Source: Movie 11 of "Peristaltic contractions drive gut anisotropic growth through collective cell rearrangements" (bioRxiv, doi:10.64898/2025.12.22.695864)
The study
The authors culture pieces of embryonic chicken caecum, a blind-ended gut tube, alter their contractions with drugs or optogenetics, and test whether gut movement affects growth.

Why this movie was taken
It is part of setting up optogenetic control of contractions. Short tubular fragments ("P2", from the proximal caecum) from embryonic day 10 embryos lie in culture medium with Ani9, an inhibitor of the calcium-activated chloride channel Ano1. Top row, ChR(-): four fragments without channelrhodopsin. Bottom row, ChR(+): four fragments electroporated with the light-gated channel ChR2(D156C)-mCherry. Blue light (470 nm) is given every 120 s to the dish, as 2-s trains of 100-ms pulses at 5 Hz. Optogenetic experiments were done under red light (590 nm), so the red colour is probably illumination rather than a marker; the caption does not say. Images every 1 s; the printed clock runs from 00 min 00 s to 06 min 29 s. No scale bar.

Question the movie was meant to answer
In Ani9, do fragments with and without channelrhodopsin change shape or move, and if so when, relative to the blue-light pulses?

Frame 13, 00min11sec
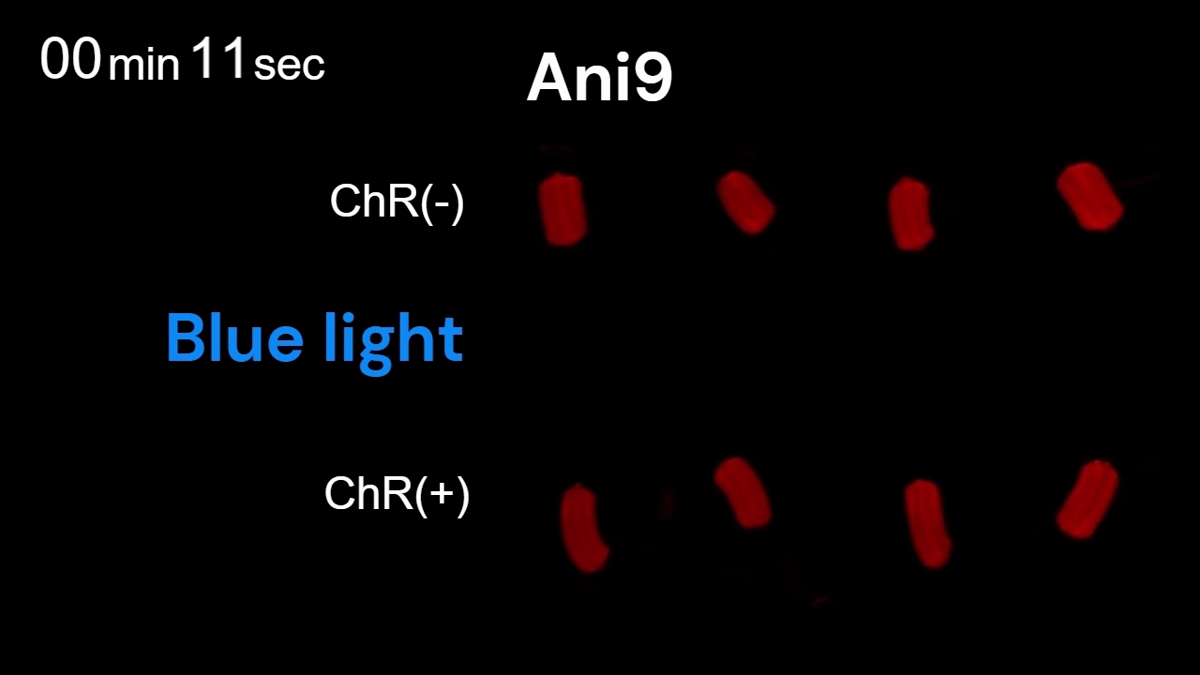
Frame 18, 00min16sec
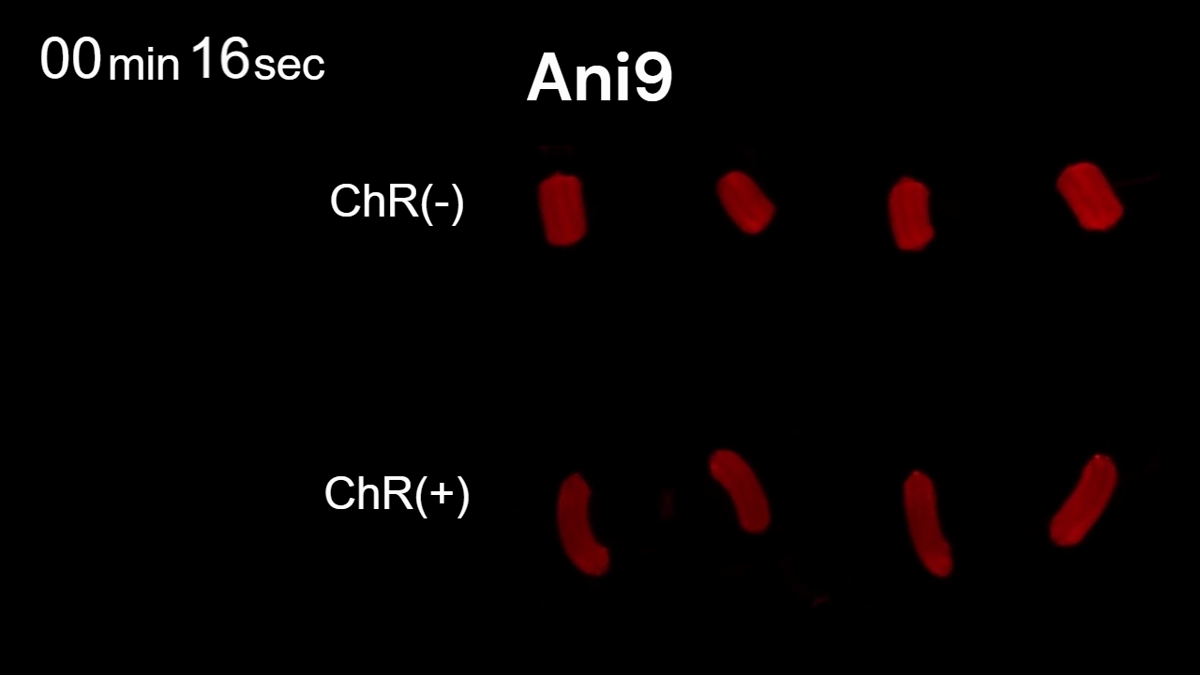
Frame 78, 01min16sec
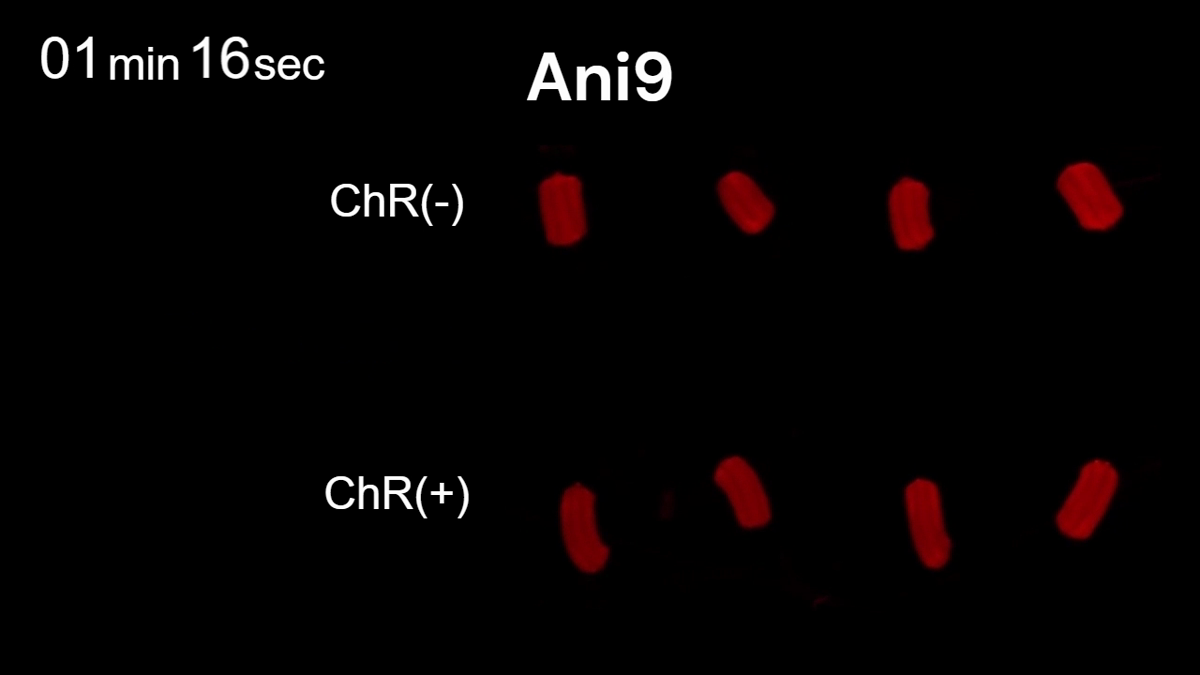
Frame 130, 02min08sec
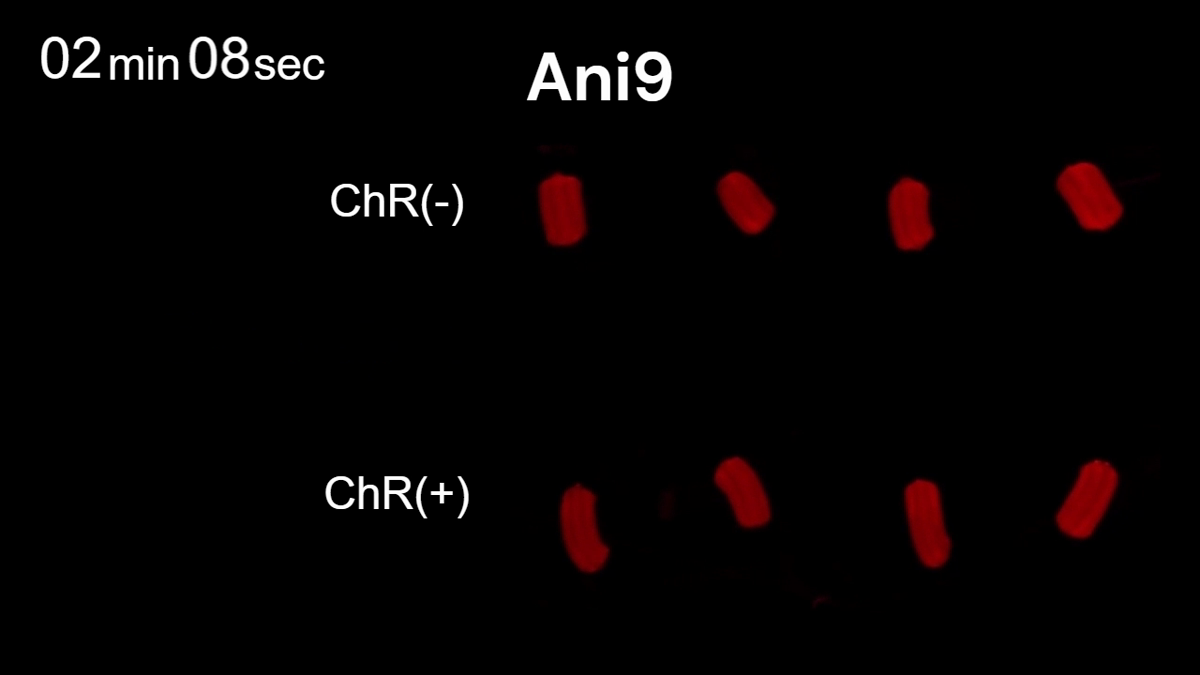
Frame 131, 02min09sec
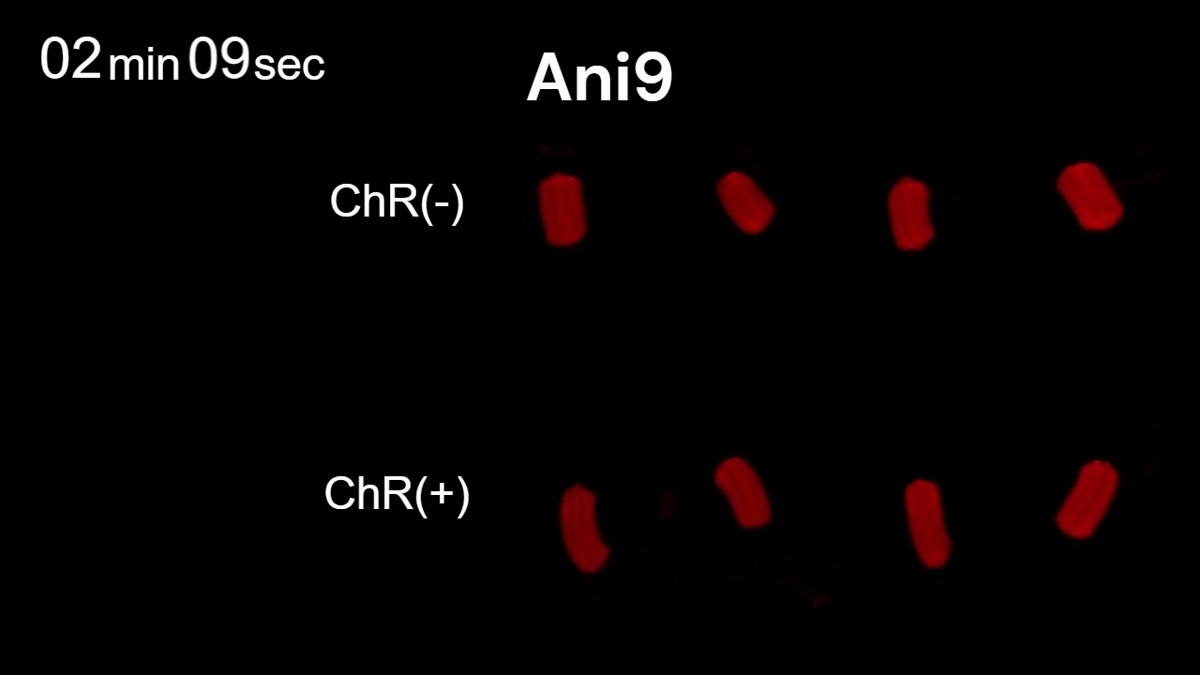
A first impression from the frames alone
With Ano1 presumably blocked, the gut wall contracts once per light train, and only if it carries channelrhodopsin. Frames: all four ChR(+) tubes change shape together after each of four light labels (visible at about 13, 133, 252 and 373 s), with no contraction between trains. ChR(-) tubes in the same light stay still. Established: Ano1 is a pacemaker conductance in gut. Inference: the contractile machinery can still be driven downstream of, or independently of, Ano1, and a paced squeeze does not restart an intrinsic rhythm. The tissue behaves as a follower without a pacemaker of its own.

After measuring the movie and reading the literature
Light paces gut pieces silenced by Ani9
With an Ano1 blocker present, the four gut pieces carrying a light-gated channel squeezed once per flash train while four without it did not; this is the authors' own reported result, and it does not show that the tissue has lost its pacemaker.

The observation holds, in one dish. Tracking outlines, the four channelrhodopsin-positive gut pieces contract in 16 of 16 fragment-by-train events, lengthening 19-24% and narrowing 3-12%, all four starting in the same frame and relaxing halfway in about 6-14 s. The four negative pieces contract in 0 of 16; two show tiny brightness changes at the trains, probably stray light. One time given by the first reader (252) should be 254, and the printed labels lead movement by 0 to 3 frames, so response delay cannot be read.

Other movies agree. The Movie 9 fragment in Ani9 is still before light, then contracts for 9 of 9 trains. Untransfected DMSO fragments contract 7-12 times in six minutes without relation to light; four of four Ani9 fragments do not.

What is seen is that light plus channelrhodopsin drives contraction in Ani9. The mechanism is untested here: Ano1 block was not measured, and no movie shows which cell is excited. The likely route is depolarisation of ring muscle and entry of calcium through L-type channels; the authors say this and report that nifedipine abolishes the response. They plot the result and name Movie 11 (Fig. 2e, g, h, j). Earlier, the same laboratory paced a quiet isolated cloaca with this tool. Nothing in the finding as written is new.

Two parts are too strong. 'Once per train' is exact in this clip, but over 22 h the authors' own plots show a gap in the trace and rates of about 22-34 per hour where 30 is expected. 'Without a pacemaker of its own' is contradicted: Ani9 fragments without channelrhodopsin still contract about five times an hour, so a six-minute clip would often look silent.

Nor is silence between trains specific to Ani9. In Movie 8, without the drug, one fragment's spontaneous waves are not detected after the first train (0 events in four windows, against 5 before). Injecting the earlier waves into the longest quiet window recovers 4-5 at full size but only 2-3 at half size, so weak waves could be missed, and a looser threshold finds three small events that do not travel. Pacing, slow closure of this channel variant or chance arrest could explain it. It is visible but uncommented in Fig. 2d.

Spontaneous squeezes in Movie 8 travel along the tube, while evoked ones mostly narrow it at once at 2-frame sampling, as expected when the whole dish is lit.

The useful follow-up is DMSO and Ani9 ChR(+) fragments recorded for longer after a single train, beside unlit siblings, with muscle and pacemaker-cell calcium imaging.

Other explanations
(a) Blue light, heat or dish movement evokes contraction without channelrhodopsin: <2%. Against: 0 of 16 ChR(-) events in the same dish; DMSO ChR(-) contractions not timed to light, P=0.47. (b) Spontaneous contractions that coincide: <1%. Against: 119-121 frame spacing and same-frame onset in four separate fragments. (c) Display or editing artefact: <2%. Against: real shape change with slow relaxation, no duplicate frames; only label timing is loose. (d) ChR(-) fragments unable to contract: about 3%. Not tested in this movie; the authors' Ani9 ChR(-) trace contracts later in culture (Fig. 2g). (e) Light excites ICCs or nerves, which drive muscle: about 20% as a main route; untested. (f) Silence between trains comes partly from pacing or slow-closing D156C, not only from Ani9: about 40% as a contributor. For: Movie 8 (1 fragment) goes quiet after light in DMSO; D156C has a prolonged open state. Against it as sole cause: Movie 9 is silent before any light.

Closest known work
Nearest: the source preprint (opened), same result, same movie; nothing is left as new in the finding as written. Nearest earlier paper: PMC10245550, Shikaya 2023 (opened): same D156C tool, chick hindgut; isolated cloaca that had ceased contracting followed pulsed light (median 10 per 10 min, n=5). Same: quiet embryonic gut paced by light. Differs: no Ano1 inhibitor, other region, focal light. PMC11903454, Kawamura 2025 (opened): chick caecum; a tapped contraction in P2 delays the next spontaneous one by 30.75 s on average (E12, n=6), and 3 days of light-driven waves slow the latent rhythm. Differs: no Ani9. PMC8039938 (opened): ChR2 mouse gastric muscle contracts to light, tested also in a model with ICC and nerve damage. PMC7806270 (opened): Ano1 needed for ICC slow waves, muscle calcium entry downstream. PMC12373395 (opened): nifedipine stops contractions in chick hindgut organoids. PMC8909857 (opened): D156C prolonged open state. PMC4878759 (abstract only): Ani9 as Ano1 inhibitor.

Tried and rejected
Light response in ChR(-) of Movie 11: no contraction, only the sub-pixel and sub-grey-level changes listed. Light entrainment of ChR(-) DMSO fragments in Movie 10, where one fragment seemed to start at the second label: P=0.47 overall, 0.135 for that fragment. Latency: labels loosely placed. Small contractions between trains in ChR(+): none above noise. Propagation of evoked squeezes: the 13 middle segments reach half depth in the same sampled frame in 4 of 4 Movie 9 trains tested and 2 of 4 in Movie 8; a third has 12 of 13 together, and the first is confounded by a spontaneous wave. Some Movie 8 segments barely narrow (0 to -2%). Only every second frame was decoded, so fast propagation is not excluded. Spontaneous-wave loss in Movie 8: injection test run, a check.

